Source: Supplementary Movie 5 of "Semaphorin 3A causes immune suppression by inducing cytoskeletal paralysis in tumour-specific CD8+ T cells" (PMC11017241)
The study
The authors test how the secreted guidance protein semaphorin-3A (Sema3A) acts on mouse CD8+ T cells, including their adhesion, movement and actin cytoskeleton.

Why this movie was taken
It follows live OT-I CD8+ T cells, activated for 48 hours, on a coated activating surface (probably ICAM-1 plus anti-CD3, as in related experiments; not stated for this movie). It is a single greyscale panel of interference reflection microscopy (IRM), with no fluorescent marker. IRM shows where the cell lies close to the surface; close contact generally looks darker than the background. There are three stages of about three minutes each: medium only, then recombinant Sema3A (Sema3A S-P) added, then Blebbistatin, a myosin-II inhibitor, added as well. Printed labels give the frame, the time (min:s) and the additions. Recorded at 1 frame per second; the clock runs from 00:00 to 08:58, and only about every second frame seems distinct. Scale bar 10 µm.

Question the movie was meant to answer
Do the shape, area and edge movement of the T cell's contact with the surface differ between the three stages, and if so how?

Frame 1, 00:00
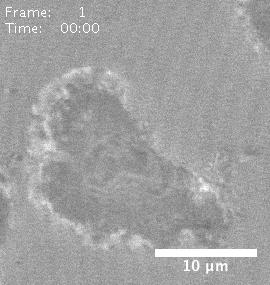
An activated OT-I CD8+ T cell has spread on the activating surface and holds a broad, close contact with it, the in vitro counterpart of an immune synapse. In T cells generally, receptor signalling and the integrin LFA-1 drive such spreading: Arp2/3-branched actin pushes the lamellipodial edge outward, while myosin II contracts actin bundles further in and helps pull the network inward. LFA-1 anchors this flow to its ligand, probably ICAM-1 here, so contact area reflects the balance of protrusion, adhesion and contraction.

At this medium-only start the contact is a lobed, roughly triangular footprint up to about 20 µm across, much wider than a rounded T cell, so spreading is well advanced. Its interior is fairly evenly dark, meaning the membrane lies close to the surface over most of the area. A patchy bright rim suggests membrane lifted slightly off the surface, probably ruffles or lamellipodial folds, though one still frame cannot show whether any stretch is advancing or retracting. Neighbouring cells also appear to adhere at the margins.

Sema3A, which in other cells signals through neuropilin-1 and plexin-A to weaken integrin adhesion and remodel actin, comes next. Blebbistatin will then test whether any response needs myosin II contractility.

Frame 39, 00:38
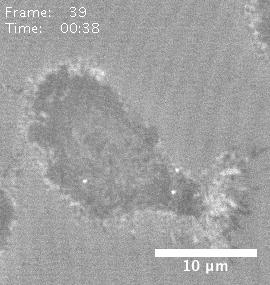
Before any Sema3A, the T cell is already polarised and crawling on the surface. Its contact gains ground at one end and gives it up at the other. At the broad front, loosely attached membrane first fans out as a thick, restless fringe during the first 20 s. Close contact then fills in much of that zone by 00:25–00:38, moving the front outward by roughly 1–2 µm. Lamellipodial actin is probably pushing membrane forward before integrins secure it.

At the opposite end the contact withdraws by about 2–3 µm along its lower and trailing margins and narrows to a blunt tail. Spiky, loosely attached strands remain beyond it, probably retraction fibres still held by old adhesions. Myosin II commonly drives such rear detachment, though this stage does not test that.

The bright rim I read as ruffling therefore fits that reading at the front, but towards the tail it is more likely peeling membrane. The footprint looks somewhat smaller, so Sema3A must be judged against this moving baseline.

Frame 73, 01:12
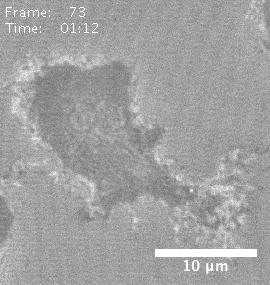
Still in medium alone, the T cell keeps crawling but steers, adding contact at one shoulder of its front while drawing in the opposite flank. Loose membrane thickens along the shoulder by 00:49. Close contact then fills much of that zone by 00:55, making a blunt new lobe roughly 3 µm beyond the old edge. This supports the earlier reading that protrusion precedes adhesion, probably Arp2/3-driven actin followed by integrin engagement. The sequence is not automatic, though: from 01:01 a second loose fringe grows on the other shoulder, with little secure contact behind it yet.

The far flank smooths and retreats by up to about 3 µm, mostly after 00:55, and the tail contact thins and shortens, leaving ragged attached membrane. A small side lobe stays put as the flank beside it becomes concave, probably held by local adhesion. The front lamella is evenly dark, so tightly apposed, whereas the mottled centre probably reflects uneven membrane spacing or organelles. This cell therefore remodels its edge vigorously without Sema3A.

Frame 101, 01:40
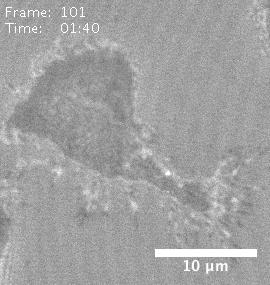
Still without Sema3A, the T cell turns the loose fringe on its second shoulder into secure contact, so that fringe was a delayed advance rather than a failed one. Close contact fills in mostly between 01:12 and 01:26, making a pointed corner about 2 µm beyond the old edge, then slows. The rest of the front gains about 1-1.5 µm, chiefly after 01:31. Protrusion thus shifts along the front, probably as Arp2/3-driven actin growth and integrin engagement vary locally.

The rear lets go in steps. The stub on the lower flank separates, leaving a small residue, and that flank straightens. The side lobe fades by 01:35-01:40, so its adhesion was temporary. The tail narrows to a neck about 2-3 µm wide, but its far end still grips the surface. Myosin II is probably pulling against that remaining adhesion, though membrane tension from the advancing front could contribute. An arc of less even contact now separates the dark front lamella from the cell body, possibly marking the lamella's inner boundary.

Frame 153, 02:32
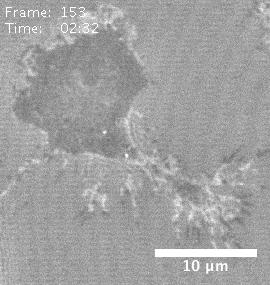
Still in medium alone, the T cell separates the close contact of its body from that of its tail, so migration now succeeds by peeling away the rear. A thin seam of lifted membrane already cuts the neck from the body by 01:46-01:48. The neck itself stays a continuous band of close contact, thins to a thread by about 02:15 and is broken into patches by 02:32. The tail tip still grips the surface amid a fan of spiky fibres, so adhesion probably failed first where neck meets body, not at the tip. Thin membrane out of IRM contact may still connect them. Myosin II contraction is a likely driver, but forward traction could also stretch the neck.

The body's rear margin advances about 2 µm. At the front, one shoulder extends a corner by 02:06, leaving the flank behind it concave. The other builds a thick loose fringe by 02:23, then secures roughly 2 µm within nine seconds, again protrusion before adhesion. The inner arc did not persist, weakening its reading as a stable lamella boundary. Loss of tail contact is therefore not, by itself, evidence of Sema3A action.

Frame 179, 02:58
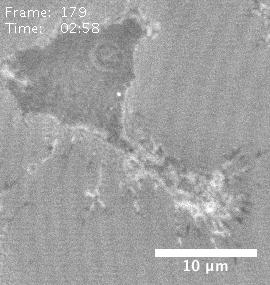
Still in medium alone, the T cell advances at both front shoulders and draws in its sides, becoming a wedge with a new tail. Each shoulder secures roughly 2 µm, partly where loose membrane had stood. The middle of the front gains less. The lower flank withdraws about 2–3 µm, but the rear corner stays held, leaving a tapered neck by 02:45. The opposite flank loses its fringe and corner mainly after that, becoming smooth and concave, probably under tension between front traction and the held rear. Branched strands, probably retraction fibres, emerge behind the lower flank.

The old tail tip loses most of its close contact by about 02:41, though spiky attachments persist. The new neck still points along that remnant, so the body is probably still tethered to it.

A ring about 3–4 µm wide in the lamella is distinct at 02:35, fades by about 02:45, then returns nearer one front shoulder from 02:49. Its concentric fringes suggest locally curved membrane, perhaps over a vacuole or organelle, and its coming and going shows that this curvature is changeable.

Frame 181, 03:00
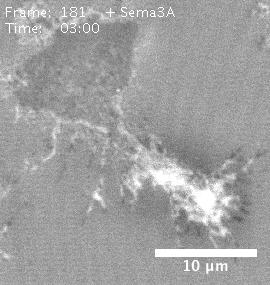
At the start of the Sema3A stage, the T cell has already lost close contact at its rear and outer front shoulder, but this cannot yet be credited to Sema3A. Nothing comparable happens from 02:58 to 02:59. Then the whole cell looks different one second later, including its fibres, so recording was probably paused during the addition. Any response, ordinary crawling and disturbance from adding liquid are therefore mixed together.

The dark neck has lifted from the surface or pulled out of it, leaving bright-edged strands towards the old tail. The tail itself is a much brighter mass, probably membrane that recoiled or bunched above the surface while spiky fibres stayed attached, though a focus shift could add to its glare and halo. The outer shoulder has drawn back by about 1 µm, with loose membrane beyond the front, yet the main contact remains broad and dark. Adhesion has thus not collapsed. The lamella ring is gone, so it was a transient membrane curvature.

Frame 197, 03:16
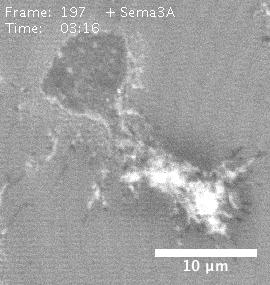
The T cell now loses contact on nearly all sides with no compensating advance, a clear break from its medium-only crawling. Over 16 s its footprint shrinks by roughly two fifths and becomes compact and rounder. The outer front shoulder pulls back about 2.5 µm, steadily from the start. The leading margin retreats about 1 µm, mostly after 03:11, and the other front corner blunts last. Loose membrane beyond the front fades without becoming secure contact, so protrusion there has probably stalled.

Spiky, loose membrane is left along one flank, suggesting peeling from residual attachments. Small bright spots inside the contact probably mark membrane lifting locally. The remaining area stays dark, so the cell still adheres, as do the tail's fibres.

Sema3A signalling that weakens LFA-1 adhesion and lamellipodial actin would fit, as would myosin II-driven contraction. The gradual retreat argues against a single jolt from added liquid, but without a mock addition this cannot be excluded.

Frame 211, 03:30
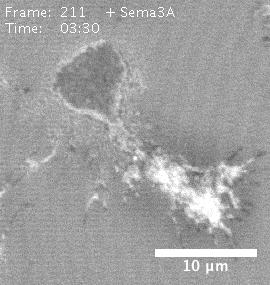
The T cell keeps giving up contact from the front inward, so its crawling has now reversed into retreat. The footprint loses roughly another third of its area in 14 s, about as fast in relative terms as before. The leading margin and outer shoulder draw back about 1–1.5 µm, while the lower flank and rear barely move. The contact thus becomes a small triangle about 7 µm across, its rear corner still pointing along strands toward the anchored tail. No new close contact forms.

A continuous loose rim now lines the retreating front and lower flank, probably membrane peeling at the edge. The interior, by contrast, grows about 40% darker relative to the bare surface, and its bright spots fade from about 03:21. The membrane that remains therefore probably lies closer to the surface, though denser cytoplasm in a shrinking cell could also darken IRM. Detachment is not spreading from within. Weakened LFA-1 adhesion and failed actin protrusion at the edge would explain this, with myosin II tension perhaps helping. The tail's persistent spiky attachments show that adhesion loss is uneven. Retreat lasting half a minute makes a brief disturbance from the addition less likely, though not excluded.

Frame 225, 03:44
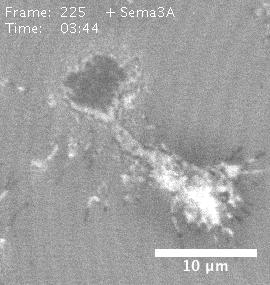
The T cell is still giving up contact, and detachment has now spread from the front to its rear corner. The close contact loses roughly another three tenths of its area, shrinking to about 5–6 µm across. The front tip blunts first, mostly by 03:37, and ends about 1.5 µm back. The outer shoulder withdraws about 1 µm, and the rear corner then shortens and rounds off. One side barely moves, while loose membrane thickens beside it without becoming secure contact.

The smooth edge turns scalloped from about 03:39 and the loose rim along the front breaks up, probably because individual adhesions now fail at different times. The loose rim on the lower flank persists, slightly outside the receding contact.

From 03:32 the neck resolves into a continuous, two-edged strand about 1 µm wide, supporting a membrane tether between body and tail. Weakened LFA-1 anchorage under cortical tension would fit, but myosin II's share is untested. The tail's fibres still hold.

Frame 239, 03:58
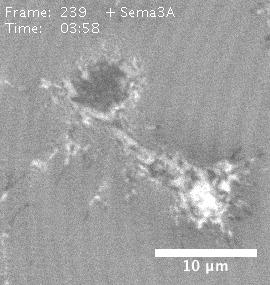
The T cell keeps losing contact, but only at its edge, so its remaining adhesion is retreating into a compact core. The footprint loses perhaps a fifth of its area, mainly at the outer shoulder, which withdraws about 1 µm, and at the front tip, while the lower margin stays nearly fixed. The edge is fairly smooth until about 03:51, apart from a notch at the front. Clefts then cut into it, probably as small groups of LFA-1 bonds fail and membrane lifts between those still holding. The interior does not pale: it darkens further until about 03:50 and then holds, so the core stays closely apposed while its margin comes away.

Loose membrane now surrounds most of the contact, with a strand about 3 µm long beyond the outer shoulder. No close contact follows it, so it is more likely peeled membrane or a retraction fibre than renewed advance.

The tail also remodels: its body-side half dims into a mottled mesh while its core stays bright, and one long straight fibre fades. Membrane there is probably redistributing between attachments. The tether persists but is less distinct where it meets the body.

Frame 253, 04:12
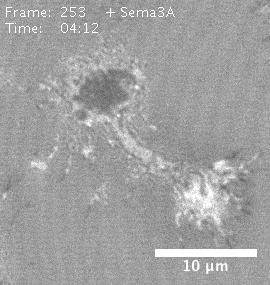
The T cell's rapid loss of contact is slowing as it re-forms small patches of adhesion, and its tether to the old tail slackens. The front tip draws back about 1 µm, but the footprint shrinks only slightly and becomes a smoother oval. A separate dark spot appears beside the lower flank by about 04:02 and grows to about 1 µm wide. From 04:05, close contact also extends by up to about 1 µm as a short dark arm at the front shoulder farther from it. These could be the first local re-adhesions since Sema3A, although a membrane height change alone could darken IRM. Loose membrane spreads into a grainy halo beyond the front without becoming secure contact there.

The tether thickens and bows, and its tail end becomes faint by 04:12 as the mesh joining it to the tail fades. It has probably slackened and recoiled toward the body, while a thin link may persist out of IRM range. The tail's compact core opens into dimmer, radial strands from about 04:10, as if bunched membrane is collapsing along its remaining attachments. With less pull from the tail, the body may keep its last adhesions more easily; fewer, stronger bonds remaining would explain the slowing equally well.

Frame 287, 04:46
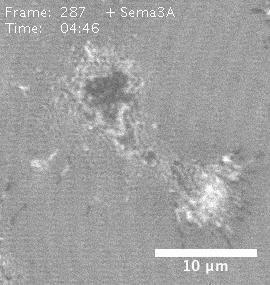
The T cell briefly regains a little close contact, then resumes losing it. Its contact area grows by about a tenth after 04:12 and stays near that level for almost half a minute. Part of this comes from the dark spot beside the lower flank, which joins the main contact at about 04:27 and so probably was a real local re-adhesion. The contact becomes squarer and slightly more rearward by 04:35–04:40. Its outer shoulder and lower flank then withdraw, including the added patch, leaving a dark core about 4–5 µm across, roughly a fifth to a quarter smaller. The core itself stays dark. The plateau was therefore a pause, not recovery, and the restless halo beyond the front secures nothing, so new integrin anchorage forms but does not last.

A strand still reaches the tail until about 04:29. It darkens from 04:23, probably as membrane settles closer to the surface, then resolves into separate dark patches. Pearling of a slackening membrane tube, or local adhesions, could explain this. By 04:46 a visible gap separates the last patch from the tail. The tail's body-facing side flattens and dims, but its anchored remnant persists.

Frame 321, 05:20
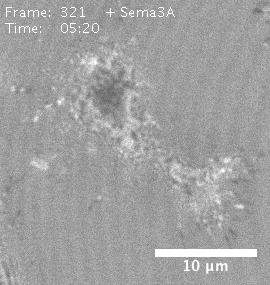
The T cell keeps only a weak foothold under Sema3A: its close contact stays about 4 µm across and drifts slightly rearward. The core's edge becomes less distinct and its interior patchier and paler by 05:20, probably because the remaining membrane is lifting unevenly between fewer LFA-1 bonds, though slight defocus could contribute. Membrane in the halo keeps moving without securing contact. By 05:09 a strand about 3 µm long projects from one flank, then breaks into bright beads by 05:20, fitting a thin retraction fibre or filopodium held at points better than a new lamellipodium.

The gap I noted at 04:46 was not a final break, as a dark, bowed segment nearly spans it by 04:52–04:57. The tether then fragments and fades. The tail's bright core spreads and dims, chiefly after 05:03, into a coarse mesh, probably as bunched membrane collapses or disperses while some peripheral attachments hold. Loss has slowed, but the cell shows no recovery.

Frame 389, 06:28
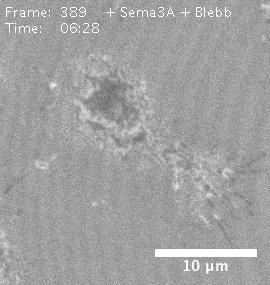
The T cell stops losing contact soon after Blebbistatin arrives and begins a modest re-spreading. Under Sema3A alone, its core keeps tightening to about 3–3.5 µm across by 05:54 and stays dark to 05:58. The core and its surroundings then look different between 05:59 and 06:00, so recording was probably paused for the addition, and what happened in that gap is unknown. On the far side of it the core is still narrow, at about 9 µm² of close contact. By 06:17 contact extends rearward, and by 06:28 it spans roughly 5 µm and covers about half as much again. Relief of myosin II tension would fit, letting membrane settle and remaining LFA-1 bonds hold or re-form. The new contact is paler and patchy, however, so firm anchorage is not shown, and the earlier plateau was only a pause. Liquid addition or slight defocus could also contribute.

The halo stays as restless as before, while a continuous loose rim forms along the lower flank. The beaded strand beyond the outer shoulder lasts until 05:59 and is gone at 06:00, so its loss falls in the gap.

The tail's mesh splays into streaks, then dims to thin, dark radial fibres lying close to the surface, probably residual attachments. Fine strands span the gap to the body again by 06:28, so the tether I described as fading was probably partly out of IRM range.

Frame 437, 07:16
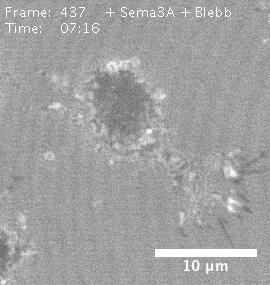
The T cell now truly re-spreads with Sema3A still present, so myosin II activity was probably helping to hold its contact small. Close contact stays compact at 06:36, then enlarges through most of the next 40 s, fastest after 07:00, to about 5 by 7 µm, roughly double its 06:28 area. It gains about 1.5 µm at the rear and over 1 µm along the flank opposite the lower one, but only about 0.5 µm at the front, so spreading is not yet a forward crawl. My worry that this was another pause no longer holds: the patchy interior has become evenly dark, fitting renewed, more uniform adhesion. Loose membrane flickers beyond the front from 06:44 and lies against the secure edge by 07:16, suggesting that actin protrusion has resumed. In other work, T cells with less myosin IIA also spread more widely (PMC3421155), so Blebbistatin might act alongside Sema3A rather than by undoing its signal.

A neighbouring cell also gains dark contact from about 07:00, though it is cut by the edge of the view and could partly be crawling in. Waning Sema3A signalling could still contribute, and the footprint remains far below its medium-only size.

The bridge to the tail thickens, then fades, while bright membrane gathers at the bases of the tail's persistent fibres.

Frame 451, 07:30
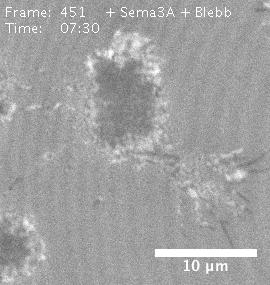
The T cell's recovery under Blebbistatin now includes vigorous protrusion at the front, and new adhesion follows. Close contact grows by roughly a third, to about 5.5 by 8 µm. Loose membrane first gathers into a clump ahead of the front by 07:18 and thickens until 07:25, while the dark edge behind it barely moves. The clump then fans into a cap reaching about 3 µm beyond the contact, and the front secures about 1 µm by 07:30. This is the protrusion-before-adhesion order seen in medium alone, so actin-driven spreading probably no longer depends on much myosin II activity. Slower retrograde flow could even help LFA-1 bonds hold.

The rear also gains a little ground, though its edge fluctuates. The lower neighbour enlarges its contact, and another shows new contact at the field's edge. This fits a shared response, but both cells are only partly in view and could be moving in, and waning Sema3A remains possible.

A strand again links body to tail by 07:28. The tail's bright membrane shifts and partly disperses, but its dark fibres still hold.

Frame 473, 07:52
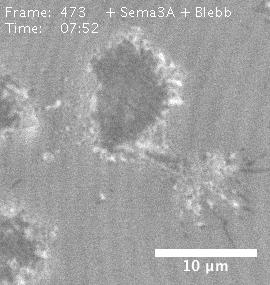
The T cell now converts its loose frontal cap into secure contact, so spreading under Blebbistatin is turning into directional advance. Close contact grows by more than a third, to about 6.5 by 10.5 µm. The front fills in unevenly from 07:34, one half first, and by 07:45 forms a blunt point about 1.5 µm further on. The flank away from the neighbours gains about 1 µm, and finger-like loose folds extend beyond it by 07:52, probably the next actin-driven protrusion.

Meanwhile the rear corner facing the tail gives up about 1 µm beneath a wedge of loose membrane, while the opposite flank barely moves. Local release therefore continues, perhaps through adhesion turnover and residual myosin II activity.

The neighbour beside the opposite flank also shows more contact, clearly by 07:45, which fits a shared response, although a cropped cell may simply be crawling into view and waning Sema3A remains possible. The body-tail strand persists throughout. The tail's bright clumps disperse into a speckled mesh while several dark fibres still hold, so recovery is centred on the body.

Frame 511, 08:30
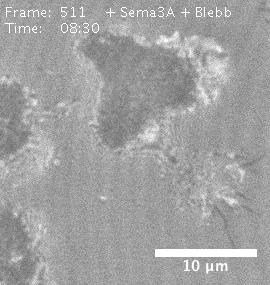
The T cell has regained a polarised, crawling-like shape under Blebbistatin, with two advancing front shoulders and a tapered rear, much like its medium-only wedge but still smaller. Close contact grows by nearly half, to about 12 µm across and roughly 65–70 µm². On the flank away from the neighbours, the loose folds I predicted would protrude do so: a dark point forms there by 08:05 and becomes a blunt lobe from 08:17, gaining about 3 µm. Loose membrane fans out 2–3 µm beyond it by 08:24–08:27, probably fresh lamellipodium. The opposite shoulder gains about 1 µm, mostly from 08:17.

Both flanks become concave while the rear corner barely moves. This suggests that membrane tension and frontal traction can shape the cell with little myosin II activity, although inhibition may be incomplete.

Both neighbours also show larger, more even contacts, again fitting a shared recovery, though they may partly be moving into view and waning Sema3A remains possible. The body-tail strand breaks into faint speckles and the tail mesh dims, but its dark fibres still hold.

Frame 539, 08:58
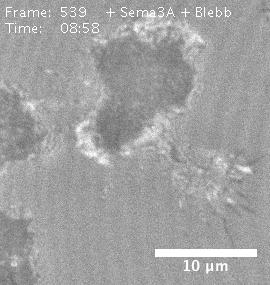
The T cell stops enlarging its contact but keeps remodelling it, so under Blebbistatin protrusion and release are now roughly balanced. Much of the frontal fan I called fresh lamellipodium shrinks by 08:44 without lasting outward advance there. The shoulder behind it gains less than 1 µm, then slips back. Close contact instead fills in about 1–1.5 µm at its forward corner, and loose membrane shifts along the leading margin. The opposite shoulder blunts by about 1 µm after 08:44. From 08:49 a loose fold about 2 µm wide swells beside the rear corner, probably a new actin-driven protrusion, still unsecured.

One neighbour gains about 1 µm, and the tail's fibres persist, though fainter.

Overall, medium-only contact crawled, Sema3A was followed by shrinkage from the edge inward, and Blebbistatin by partial re-spreading. Myosin II contractility opposing weakened adhesion would explain this, but without a Sema3A-only time control, waning Sema3A signalling remains possible.

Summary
A crawling T cell balances actin protrusion and integrin adhesion at its front against contraction and release at its rear. In medium alone (00:00–02:58), this cell pushed out loose membrane, then usually secured it as close contact. Meanwhile its rear narrowed and left a tethered, anchored tail, so the cell moved while keeping a broad footprint, about 90–100 µm² in the last minute.

After Sema3A (from 03:00), its contact shrank from the edge inward, to about 43 µm² by 03:16 and 20 µm² by 03:44. It paused near 04:20–04:40 with slight, short-lived re-adhesion, then tightened to about 10 µm², or 3–3.5 µm across, by 05:54. The remaining core grew darker, probably through closer apposition, while the edge came away. Weakened LFA-1 anchorage under myosin II tension would explain this, though neither was measured.

After Blebbistatin, contact regrew modestly by 06:28 and strongly from about 07:00. Protrusion again preceded adhesion, and the cell became lobed and polarised, about 12 µm across and nearly 70 µm² by 08:30. Growth then levelled off, below the medium-only size.

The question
Yes, the three stages differ, and the movie shows this clearly for this cell, but it answers the cause only partly. The medium-only contact is large and lobed, with advancing and retreating edges (00:00, 02:58). Under Sema3A it becomes small, rounder and then ragged; its edge mainly retreats (03:16–03:58) before slowing. With Blebbistatin added it enlarges, regains an even interior and protrudes again (06:28, 08:58), but only partly recovers.

Recovery suggests that myosin II helps keep the contact small. A companion recording supports this: another cell given Blebbistatin first kept about the same contact area, and Sema3A added afterwards caused no comparable collapse within three minutes. This also makes liquid disturbance less likely. Still, each recording follows one main cell, filming broke at both additions here, and without a Sema3A-only time control waning Sema3A remains possible. In other work, reducing myosin IIA widens T cell spreading (PMC3421155), so Blebbistatin could also oppose Sema3A by an independent route.

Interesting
First, the tail's fibres stayed attached while the body lost most of its contact. Sema3A may spare older or differently built adhesions, or the fibres may simply carry little tension. The persistence is clear; the reason is uncertain. Imaging active LFA-1 and talin alongside IRM, with tension probes, would help.

Second, membrane around the body kept moving under Sema3A, about as much as in medium alone, without securing lasting contact. Sema3A may uncouple protrusion from adhesion. However, in the companion LifeAct recording, cell outlines almost froze within about 30 s of Sema3A while edge actin became brighter. The flicker may therefore be passive membrane motion rather than actin protrusion. I am confident about the movement, not its source. LifeAct with TIRF, plus Arp2/3 inhibition or LFA-1 activation by manganese, could separate these.

Third, the cell re-polarised under Blebbistatin with its rear corner turned away from the old tail (08:58). Polarity may have been reset, needing little myosin II. The new orientation is clear, but inhibition may be incomplete. Tracking the centrosome and front markers in many cells, with myosin II knockout, would test this.

